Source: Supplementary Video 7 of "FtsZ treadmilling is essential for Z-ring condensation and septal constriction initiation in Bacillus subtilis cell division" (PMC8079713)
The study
The authors image the division protein FtsZ in live B. subtilis and perturb it with drugs and a mutant, to ask what its treadmilling (filament movement by adding subunits at one end and losing them at the other) does at each stage of division.

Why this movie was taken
It tests how FtsZ responds to the FtsZ-targeting antibiotic PC190723 (PC19). Cells of strain SH130 (FtsZ-GFP from the native locus, no flagellar motility) stand upright in microholes under flowing medium (microfluidic VerCINI), so each division ring is seen end-on. Grey level is FtsZ-GFP fluorescence. The four panels appear to be four separate septa, chosen to cover different diameters. Imaging is at 1 frame/s; the printed clock (read as min:s) runs from -01:59 to 01:50, with zero presumably the arrival of PC19, and a "+PC19" label marks treatment. Fluid exchange can briefly defocus the image, and manual refocusing can change brightness. The scale bar length is not stated for this movie.

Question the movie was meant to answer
Does FtsZ movement around the ring change when PC19 arrives, how soon, and does it depend on ring diameter?

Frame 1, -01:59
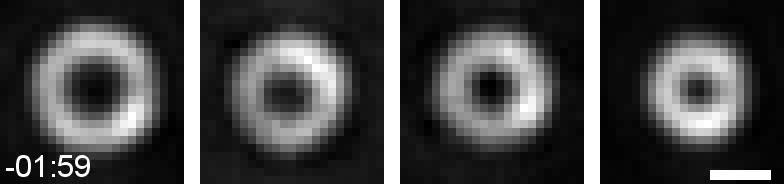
Each of these four *B. subtilis* cells is building a septum at mid-cell, organised by FtsZ, a tubulin-like GTPase that polymerises just under the membrane and is held there by anchors such as FtsA and SepF. From other work, FtsZ filaments treadmill: GTP-bound subunits join one end while hydrolysis lets them leave the other, so a filament travels around the circumference although each subunit stays put. Wall synthases then build the septum inward, so ring diameter is a rough clock of constriction. In this species, later single-molecule work found that the synthase PBP2B moves by wall synthesis, out of step with treadmilling FtsZ and only partly dependent on it (PMC10994842), so FtsZ is better seen as organising the site than as towing the synthases. PC19 binds FtsZ in the cleft between its two subdomains and stabilises the polymerised form (PMC4832351), so it should block subunit turnover and, with it, treadmilling.

Two minutes before the drug, all four septa carry a closed FtsZ-GFP ring around a dark centre. The first is widest and the last narrowest, probably the furthest constricted. FtsZ is unevenly spread: each ring has a continuous dimmer band plus one or two denser stretches, such as the long arc in the second ring, probably several overlapping filaments or bundles, since single filaments are too fine to resolve here. One frame cannot show motion; these dense stretches are the landmarks whose travel around the ring will report treadmilling.

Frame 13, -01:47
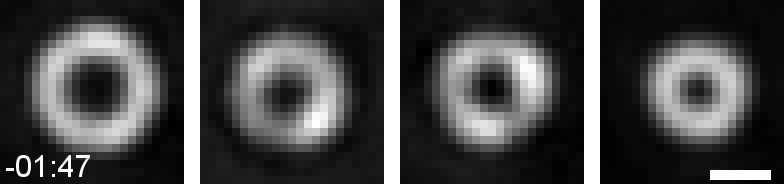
FtsZ is treadmilling and turning over before any drug arrives. The clearest track is in the third septum, where one bundle brightens and travels clockwise by about a tenth of the circumference in 12 s. The ring keeps its shape and position meanwhile, so the cell is not rotating or drifting. Probably subunits are joining the bundle's leading end and leaving its trailing end. A weaker patch on the opposite side seems to slide the other way, so filaments can probably run in both directions within one ring, as reported in other work, although the fading of the original dense stretch nearby makes this second track less certain.

In the second septum the long dense arc comes apart. Its two ends separate: one creeps slightly clockwise and fades, while the other slides counterclockwise over the top of the ring, as oppositely oriented filaments moving apart would do. Meanwhile a new bundle assembles on the lower right flank from about -01:55 and becomes the brightest in the ring. Both are visible side by side for several seconds, so the arc did not travel there.

Not every bundle travels far. In the widest septum one patch fades near where it started as another forms elsewhere, and in the narrowest the dense stretch evens out, suggesting local assembly, disassembly or spreading. Ring diameters do not visibly change, as expected if constriction is far slower than FtsZ turnover.

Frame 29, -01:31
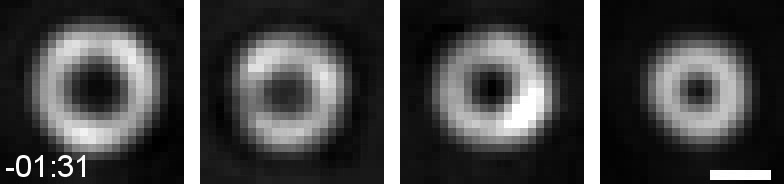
FtsZ keeps treadmilling in the untreated cells, and the third septum gives a steady track. Its main bundle moves clockwise over roughly a sixth of the circumference in 16 s and grows brighter, so it is probably gaining subunits or merging with other filaments as it travels. A weaker bundle ahead of it also moves clockwise, then fades, probably by disassembly. This weakens the earlier suggestion of opposing movement in that ring.

In the second septum the bundle that had just assembled on the lower right flank travels counterclockwise at about the same pace, also covering roughly a sixth of the circumference in 16 s. It brightens at first, then dims as it goes, so loss behind probably comes to outpace gain in front. FtsZ gathers anew on the opposite side of this ring. Bundles in neighbouring septa thus run in opposite senses, as expected if filaments have no fixed orientation around the ring.

The widest septum is less marked, but a weak dense stretch there also creeps counterclockwise, by about an eighth of the circumference. The narrowest stays nearly even, which need not mean static: closely packed filaments on a small circumference would blur together. No ring visibly constricts.

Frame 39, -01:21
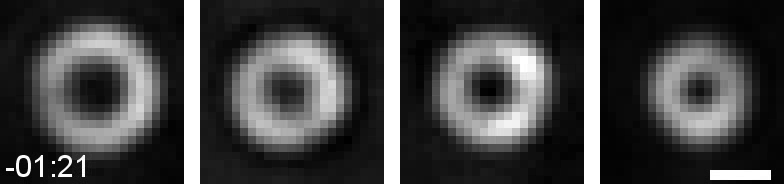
FtsZ is still turning over freely before the drug, and the third septum shows its dense stretch being taken apart. The bundle first lengthens into an arc along one flank, then resolves into two within about 7 s: one part creeps on clockwise, while another condenses counterclockwise of it and the stretch between them thins. Oppositely oriented filaments sliding apart by treadmilling would do this, which would revive bidirectional movement in this ring. A second clockwise bundle, growing from the weaker patch behind, fits almost as well. A small patch on the opposite flank appears and fades within the interval, so probably a short-lived filament assembled and disassembled.

In the second septum one dense patch fades while the other spreads in both directions into a longer, dimmer arc, as overlapping filaments of opposite orientation would do if they slid apart. In the widest, several patches dissolve and FtsZ becomes denser along one flank. The narrowest ring turns slightly uneven, hinting that its earlier evenness hid filament dynamics. No ring visibly constricts.

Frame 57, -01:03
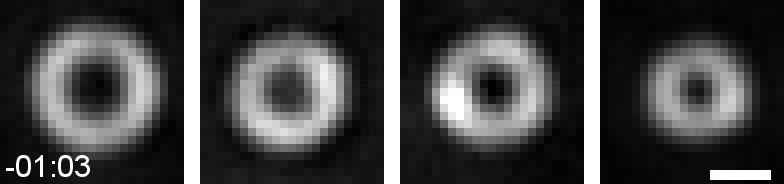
FtsZ treadmilling now shows in all four septa, including the narrowest. In the third, after both earlier dense stretches briefly dim, one bundle condenses and, over about 12 s, travels clockwise by roughly an eighth of the circumference while brightening strongly. Net gain at its leading end, or merging with other filaments, would explain that growth. It probably derives from the leading bundle seen before, though the dimming makes the link uncertain. The trailing bundle also creeps clockwise before fading, so two bundles running the same way now fit better than the filaments sliding apart suggested in the last note.

The narrowest ring gives its first clear track: from about -01:15 to -01:03 its dense stretch travels counterclockwise by nearly a fifth of the circumference, and the thinner region ahead of it shifts the same way. Even this small ring therefore carries directed FtsZ movement. In the second septum one bundle creeps steadily clockwise by about a tenth of the circumference in 17 s, while a patch across the ring assembles and spreads out. In the widest, the dense right flank edges counterclockwise by a similar amount.

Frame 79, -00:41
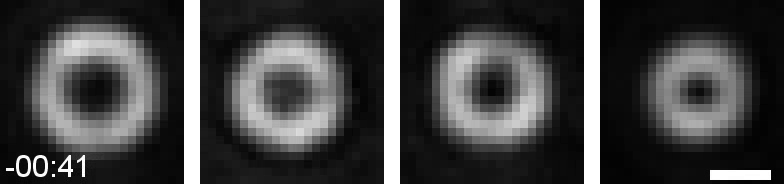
FtsZ still treadmills freely with under a minute to go before the drug, and the third septum shows that a bundle can travel while shrinking. Its brightest bundle continues clockwise by roughly a sixth of the circumference in 22 s, yet dims throughout. Loss at its trailing end probably outpaces gain at its leading end, or its overlapping filaments are spreading apart. Across the ring, a second bundle assembles and also runs clockwise for about 8 s before thinning, which further favours same-direction movement here.

The widest septum now shows clear travel too. The dense stretch on its right flank moves counterclockwise across the upper right by about -00:52 and arrives at the top of the ring by about -00:46, some quarter of the circumference in all, where it forms a bright arc. Treadmilling of one bundle explains this best, although a quick shift near -00:52 could be a handover to new filaments ahead. In the second septum, the bundle continues clockwise at its earlier slow pace, then fades and leaves that flank depleted. In the narrowest, the dense stretch dissolves within about 15 s, leaving an even ring. The outer diameters do not visibly change.

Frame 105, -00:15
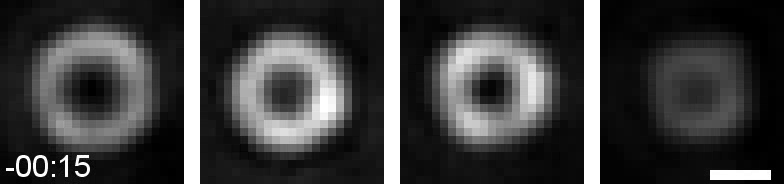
FtsZ keeps assembling and dissolving bundles within seconds in the last half-minute before the drug. In the third septum a very dense bundle gathers within about 9 s on a flank that was only moderately bright. It then creeps clockwise by only about a twentieth of the circumference over 8 s and disperses in about 5 s, while FtsZ gathers on the opposite flank. Such quick growth probably reflects filaments arriving and merging as well as subunit addition.

The second septum carries two dense stretches, at the top and the bottom. The bottom one drifts clockwise to the lower left and brightens strongly by about -00:21, then fades within about 5 s as a compact, bright bundle assembles on the right flank. The loss of one and growth of the other overlap without a bundle passing between them, so FtsZ is probably exchanged through the cytoplasm or nearby filaments. The widest holds its dense arc nearly in place for about 17 s before losing it, which fits opposed filaments or local exchange better than sustained travel.

The narrowest ring shows weak, shifting dense stretches, then dims as its dark centre fills in. That is most likely defocus from fluid exchange, not FtsZ loss or septum closure, so its dynamics cannot be judged here.

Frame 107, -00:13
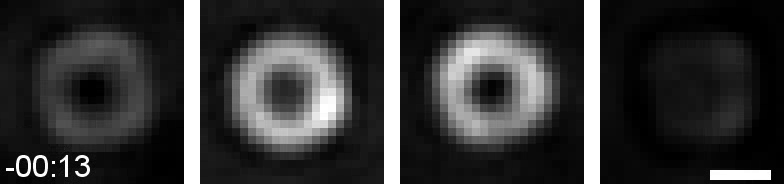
FtsZ is most likely still in place in the widest and narrowest septa, even though their signal collapses within 2 s. The widest ring dims by roughly half around its whole circumference while keeping its diameter and dark centre, and the narrowest fades almost to background. Treadmilling removes FtsZ bundle by bundle over several seconds, so it should not empty a whole ring evenly this fast. Defocus during fluid exchange fits better and supports the last note's reading, but FtsZ dynamics cannot be judged in these two cells until focus returns.

The second and third septa stay sharp, and FtsZ keeps turning over there. In the second, the compact bundle slips slightly clockwise in each frame without dimming, consistent with treadmilling, though the step is close to the resolution limit. In the third, the dense stretch on one flank continues to disperse while the patch across the ring persists and brightens slightly, so FtsZ is redistributing rather than leaving the ring.

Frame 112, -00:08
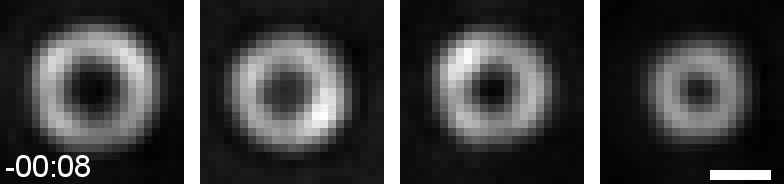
FtsZ never left the widest and narrowest septa: both rings regain their full signal within about 2 s, after staying dim for several seconds. Rebuilding a whole ring around its circumference that fast is implausible, so this confirms the defocus reading. The narrowest septum again shows a small, nearly even ring around a dark centre, so it had not closed. The widest now carries dense FtsZ stretches on two flanks, but whether they travelled there or assembled in place was hidden while the ring was blurred.

Treadmilling probably continues just before the drug in the second septum, whose bundle creeps clockwise by only about a thirtieth of the circumference in 5 s while lengthening and dimming slightly. In the third, FtsZ on one flank first spreads into an arc, then condenses into a compact bundle without clear net travel, while the opposite flank thins. Local assembly or filaments converging would explain this. All four rings are now sharp enough to serve as a baseline for PC19.

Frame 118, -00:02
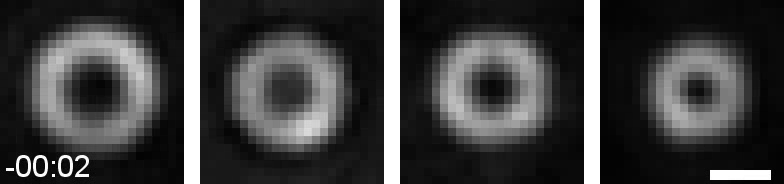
FtsZ treadmills right up to the drug's presumed arrival, and the second septum gives the clearest last untreated track. Its bundle continues clockwise by roughly a fifteenth of the circumference in 6 s, dimming somewhat toward the end. This faster stretch strengthens the treadmilling reading of its earlier near-resolution creep: subunits probably join ahead while loss behind slightly outpaces gain.

In the third septum, the compact bundle holds its place for about 3 s, spreads faintly along its flank, then dissolves over the next 3 s, leaving a nearly even ring. Filaments probably shortened or slid apart, returning subunits to the cytoplasm or neighbouring filaments. Bundles dispersed this fast well before time zero, so this need not be an early drug effect; PC19 stabilises polymers and would be expected to prolong such a bundle.

In the widest septum, FtsZ thins on one flank but stays dense on the other. The narrowest becomes only faintly uneven, too weakly to track.

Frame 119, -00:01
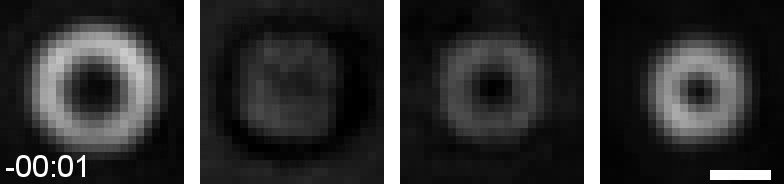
FtsZ has most likely not left the second and third septa, although their signal collapses within 1 s. The second ring loses its bright bundle, its centre fills in and it becomes a faint disc inside a dark halo. The third dims by roughly half around its whole circumference while keeping its diameter and dark centre. Even the fast bundle losses seen earlier were local and took several seconds, and PC19 should hold FtsZ in polymers rather than empty the ring. As with the other two septa earlier, defocus during fluid exchange is the best explanation. The faint residual density across from the second septum's former bundle therefore should not be read as movement.

The widest and narrowest septa stay sharp and keep their full FtsZ signal, with only slight, flicker-sized redistribution. The second septum's bundle is hidden just before the drug's presumed arrival, so whether it keeps treadmilling or stops must wait until focus returns.

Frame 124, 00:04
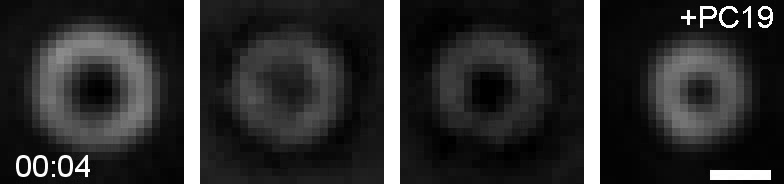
PC19 has now presumably reached the cells, with treatment marked from 00:01, but FtsZ shows no response that can be separated from focus loss. In the widest septum, the denser stretches on its two upper flanks stay in place for the first 3 s without clear travel. This ring often redistributed little before treatment, so such a short hold is not evidence of arrest.

From about 00:02 the widest ring, and slightly later the narrowest, dim by roughly a third around the whole circumference while keeping their diameters. PC19 should retain FtsZ in polymers, so renewed defocus is more likely than disassembly, although the drug's timing means a real loss cannot be excluded until focus returns.

The second septum regains a faint ring around a darker centre, confirming that its FtsZ had not dispersed. Its right flank is slightly denser, but the ring was unresolved for several seconds, so this cannot be linked to the earlier clockwise bundle. The third stays dim and nearly even, with no bundle to track.

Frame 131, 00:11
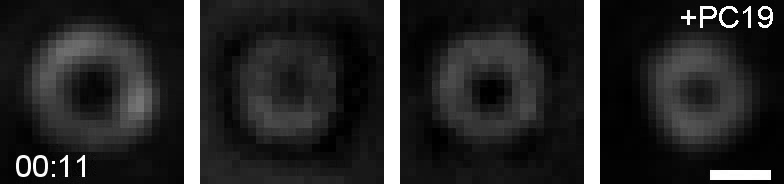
FtsZ in the widest septum cannot yet be said to move or to have stopped about 10 s after PC19's presumed arrival. A dense stretch emerges on this ring's lower right flank at about 00:05 and seems to shift counterclockwise by roughly a twentieth of the circumference by 00:10, standing out more strongly as it does so. Over the same seconds the whole ring loses about a third of its brightness, in step with the narrowest ring. If the septum is slightly tilted, uneven loss of focus could by itself make one flank stand out and appear to shift, so remaining treadmilling is possible but not shown. PC19 may also not yet have occupied enough FtsZ in this cell, since flow, entry and binding all take time.

The second and third rings vanish into blur around 00:05–00:06, then return together by 00:09, so FtsZ had not disassembled. The third comes back nearly even, with no bundle to track. The second's lower arc becomes denser, but its changing shape suggests unstable focus. The narrowest ring softens and dims evenly late in the interval, probably also from defocus, so none of the four yet tests the drug.

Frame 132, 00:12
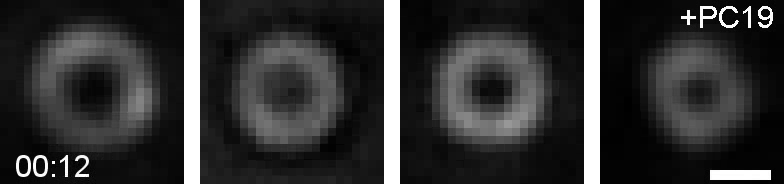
FtsZ was present all along in the second and third septa, which regain a sharp, closed ring within 1 s. Both brighten around the whole circumference at once, each roughly twofold. Subunits could hardly be recruited that fast and that evenly, and PC19 stabilises existing polymer rather than adding FtsZ everywhere, so refocusing is the likely cause, not a drug response. The second ring is now more even, but it still carries slightly more FtsZ on the lower left, so its dense lower arc was not wholly a focus artefact. The third carries slightly more FtsZ on its lower right flank, a possible landmark, but one sharp frame cannot show whether it is moving.

In the widest septum the compact density keeps its place for a second step. Two steps are too short to separate arrest by PC19 from ordinary creep, and this ring is still dim. The narrowest ring stays nearly even and shows no trackable bundle.

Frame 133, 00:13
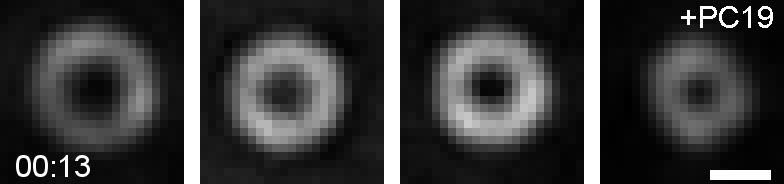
FtsZ remains in closed rings in all four septa, and the second and third complete their return to focus. The second ring brightens by roughly half or more around its whole circumference within 1 s while its centre stays dark, too fast and even for FtsZ recruitment. As it sharpens, the FtsZ density on the lower left is in the same place as in the blurred frames just before, so it is real and gives a landmark. The third ring now has a clearer dense stretch on its right flank, but apparent shifts cannot be separated from refocusing.

In the widest septum, the compact density holds its place again, now for about 3 s, and stands out less as the ring brightens, which suggests that its prominence depended partly on focus. PC19 may be starting to block subunit turnover, yet this ring also held an arc for about 17 s untreated, so arrest is not established. The narrowest ring shows no trackable change.

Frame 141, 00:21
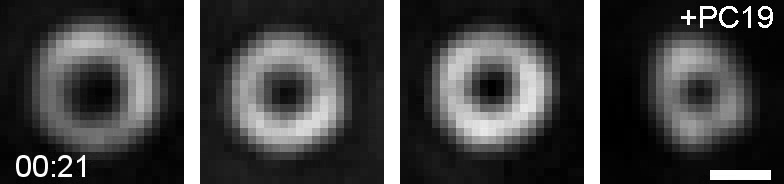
FtsZ now changes density in place rather than travelling, in the first sharp views since PC19's presumed arrival. In the second septum, the lower-left density keeps its place throughout while a second one appears on the lower right at about 00:15 and strengthens. The two stand side by side until the first begins to fade, so no bundle passed between them. Filaments can thus probably still gain and lose FtsZ locally although directed movement is no longer seen. In the third, the right flank stays dense while another stretch persists at the bottom, again without clear travel.

The widest septum keeps its top and lower-right densities near their places. Its upper right flank looks denser when the ring brightens, at about 00:14 and again by 00:21, and thinner when it dims between. The narrowest ring brightens and dims at the same moments, so this is probably focus rather than filament growth. The narrowest ring becomes patchier as it sharpens, and its patches stay put. Together this fits PC19 blocking treadmilling by about 00:13, though 8 s is too short to exclude ordinary pauses, and fixed tilt could hold an uneven pattern in the two dimmer rings. Ring diameters do not visibly change.

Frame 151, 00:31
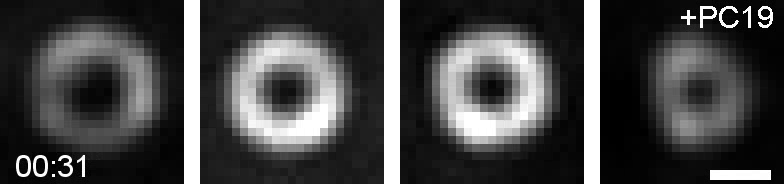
FtsZ bundles hold their places in all four septa, which strengthens the case that PC19 is blocking treadmilling across ring diameters. The second septum is most telling: its lower-right bundle stays put for the full 10 s, growing denser relative to the rest of the ring until about 00:27, while the lower-left density fades into a shallow shoulder. Subunits or short filaments are probably still joining while fewer leave, as expected if PC19 stabilises polymer, although the second and third rings brighten together, which points to refocusing as part of the change.

In the third septum, the bottom stretch keeps its place and strengthens while the right flank becomes relatively weaker, so some FtsZ redistribution continues. The widest and narrowest rings first brighten, then dim in step with each other, yet their dense stretches keep nearly the same positions, so focus change fits better than ring disassembly. Untreated bundles sometimes paused this long, but simultaneous holding in four cells is harder to attribute to chance. The rings do not visibly constrict.

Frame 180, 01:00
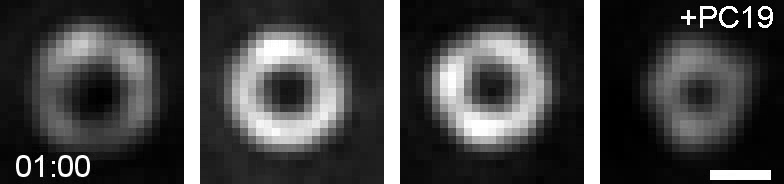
FtsZ now mostly changes density in place rather than travelling, which strengthens the case that PC19 is stopping treadmilling, although FtsZ has not frozen completely. The third septum shows this best: a dense patch assembles on the left flank by 00:41 and stays there for about 19 s, while the bottom stretch keeps its place throughout. The exception is a modest density on the lower right, which creeps clockwise by about a twentieth of the circumference around 00:34–00:42 and then merges with the bottom stretch, so slow treadmilling or uneven gain and loss probably persists there.

In the second septum the lower-right bundle thins by about 00:45 while FtsZ builds up at a pre-existing density at the top, with no bundle visibly moving between them. Parked FtsZ is therefore not simply retained; filaments may still detach, shorten or spread. The brightest parts of these two rings reach the top of the display range, which could hide small changes within them. In the widest septum the top stretch condenses in place. Its upper-right and lower-right densities alternate as the ring brightens and dims with the narrowest ring, so their apparent shift is probably focus rather than movement. The narrowest keeps its faint lower-left density without clear travel. No ring visibly constricts.

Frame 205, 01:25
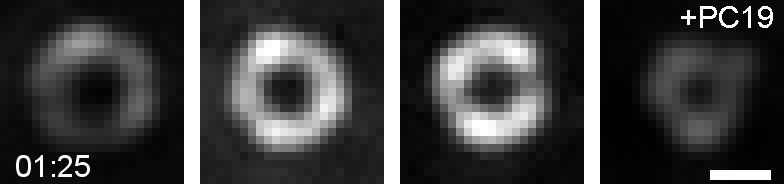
FtsZ is now condensing into separate, nearly stationary bundles instead of travelling, which fits PC19 stabilising filaments and blocking their treadmilling. In the third septum, FtsZ thins on the right flank from about 01:02 and keeps thinning, leaving a clear gap by 01:25 between a dense upper-right bundle and the persistent bottom stretch. A second, shallower gap opens on the lower left from about 01:14. Neither gap moves, so the neighbouring filaments are not treadmilling across them; filaments there probably shortened, or bundled with those beside them. The left patch is an exception, creeping clockwise by roughly a twentieth of the circumference between about 01:10 and 01:24. That is about a third of the speed of this ring's untreated tracks, so residual treadmilling or uneven growth and loss are both possible.

In the second septum, the top bundle compacts slightly counterclockwise and then holds while FtsZ thickens on the right and bottom. The widest ring keeps its top stretch and its lower-right density. The narrowest shows a distinct bottom patch that stays put, but it stands out as the ring dims. The widest dims at the same time, so focus probably contributes to both.

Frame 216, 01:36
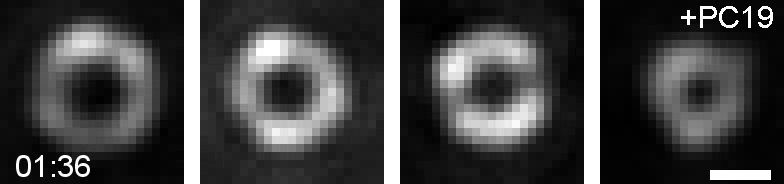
FtsZ bundles stay parked through these 11 s in the two sharpest septa, consistent with PC19 blocking treadmilling. In the second, the top bundle and the denser stretches at the right and bottom keep their places; an untreated bundle in this ring covered about a seventh of the circumference in a similar time. In the third, both gaps persist and the left patch stops its earlier creep, becoming more compact while FtsZ thins in the upper-right bundle. The bottom stretch keeps its extent but becomes denser toward its end beside the right-hand gap. Subunits or filaments can thus probably still redistribute locally, even without directed movement.

The widest and narrowest rings brighten around their circumference from about 01:32, too evenly for new FtsZ recruitment. Refocusing fits best, so their earlier dimming was mostly focus, not bleaching or FtsZ loss. The widest ring's top bundle holds its place, but the emerging upper-right density cannot be called new assembly. The narrowest ring's bottom patch now stands out less against its flanks, so some of its earlier prominence was probably a focus effect. No ring visibly constricts.

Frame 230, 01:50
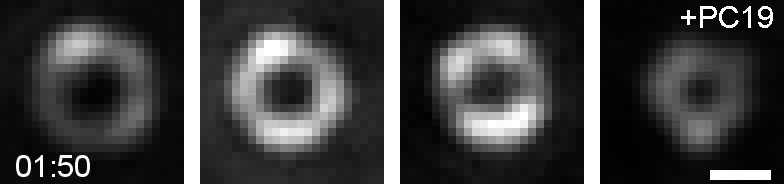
FtsZ stays parked to the end of the recording, as expected if PC19 holds it in polymers that no longer treadmill. Over these 14 s the second septum's top bundle and its right and bottom densities keep their places, whereas an untreated bundle there covered about a seventh of the circumference in 12 s. In the third septum FtsZ thickens in the bottom stretch while the lower-left gap deepens and the right-hand gap persists. Its left patch dims by about 01:41 and FtsZ at the top becomes slightly more compact, so local exchange or bundling probably continues.

The widest ring's top bundle also holds, but its upper-right density fades gradually as the ring dims; refocusing made its emergence doubtful, so its loss is too. The narrowest ring's bottom patch stands out again as its flanks dim, probably partly through focus.

Overall, directed movement has largely gone by the first sharp views about 13 s after PC19's presumed arrival, in all four rings, including the narrowest and widest, which both showed directed tracks before treatment. Local remodelling and occasional slow creep outlast it. The rings persist without visible constriction, so PC19 appears to stop movement without dismantling them.

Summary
FtsZ polymerises under the membrane at mid-cell. From other work, its filaments treadmill; in *B. subtilis* the septal synthase PBP2B moves by wall synthesis, out of step with FtsZ and only partly dependent on it (PMC10994842). Before treatment, all four septa carried closed but uneven FtsZ rings whose bundles formed, moved and dissolved within seconds. Clear tracks ran clockwise in the third septum (-01:59 to -01:36, and about -01:15 to -00:41), counterclockwise then slowly clockwise in the second (-01:55 to -01:32, -01:20 to -00:44), and counterclockwise in the narrowest (-01:15 to -01:03) and widest (about -01:15 to -00:46). Other bundles paused or exchanged locally. Rapid, whole-ring dimming between about -00:15 and 00:12 was most likely defocus, since the rings returned within seconds.

From the first sharp views after PC19, at about 00:13, FtsZ changed density mostly in place in all four rings, and later gathered into separate dense stretches with thinner regions between them. This fits PC19 stabilising polymer and blocking the subunit loss that treadmilling needs. Slow creep and local exchange continued, mainly in the third septum. The rings persisted to 01:50 without visible constriction.

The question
Mostly answered. FtsZ movement does change. Before treatment, the pattern around a ring bore almost no relation to itself 20 s later (mean correlation -0.2 to 0.11); after 00:13 it did in all four (0.67 to 0.94). In the companion DMSO movie, two rings stayed changeable after the same kind of medium switch (0.16 and 0.38), so the switch alone does not explain the arrest. Directed movement has largely gone by about 13 s. The onset could be earlier, because defocus hides several rings from -00:01 to 00:12 and drug arrival was not measured; other work also describes arrest within seconds at all stages of division (PMC10994842). I see no obvious diameter dependence, and both the widest and narrowest rings had travelling bundles beforehand. But four rings are few, and those two change brightness together, so fixed tilt or focus may add to their steady pattern. The second and third rings are the safer evidence. Kymographs from more cells at each diameter, with drug arrival marked by a dye, would settle this.

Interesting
1. FtsZ gathers into discrete bundles after movement stops. In the third septum, a right-hand gap deepens from about 01:02, a second opens on the lower left from about 01:14, and both last to 01:50. PC19 may promote lateral bundling or lock in uneven growth. I am fairly sure of the clustering, not of its cause. Super-resolution imaging and PC19-resistant FtsZ would test it.

2. Parked FtsZ still redistributes. In the third septum, a lower-right density creeps at about 00:34–00:42 and merges with the bottom stretch; the left-flank patch assembles by 00:41, creeps at about 01:10–01:24, then dims by 01:41 while the bottom stretch thickens. Subunit exchange or filament diffusion may outlast treadmilling. Confidence is moderate, since focus affects brightness. FRAP or single-molecule lifetimes before and after PC19 would separate exchange from filament movement.

3. The narrowest ring becomes angular, with a protruding FtsZ patch by 01:50. Stiffened bundles might resist the septum's curvature, or FtsZ might sit slightly outside the ring plane. Confidence is low: the patch stands out whenever this ring dims, in step with the widest ring, so tilt or defocus is the likelier cause. Three-dimensional imaging with membrane and cell-wall labels would show whether the septum itself deforms.

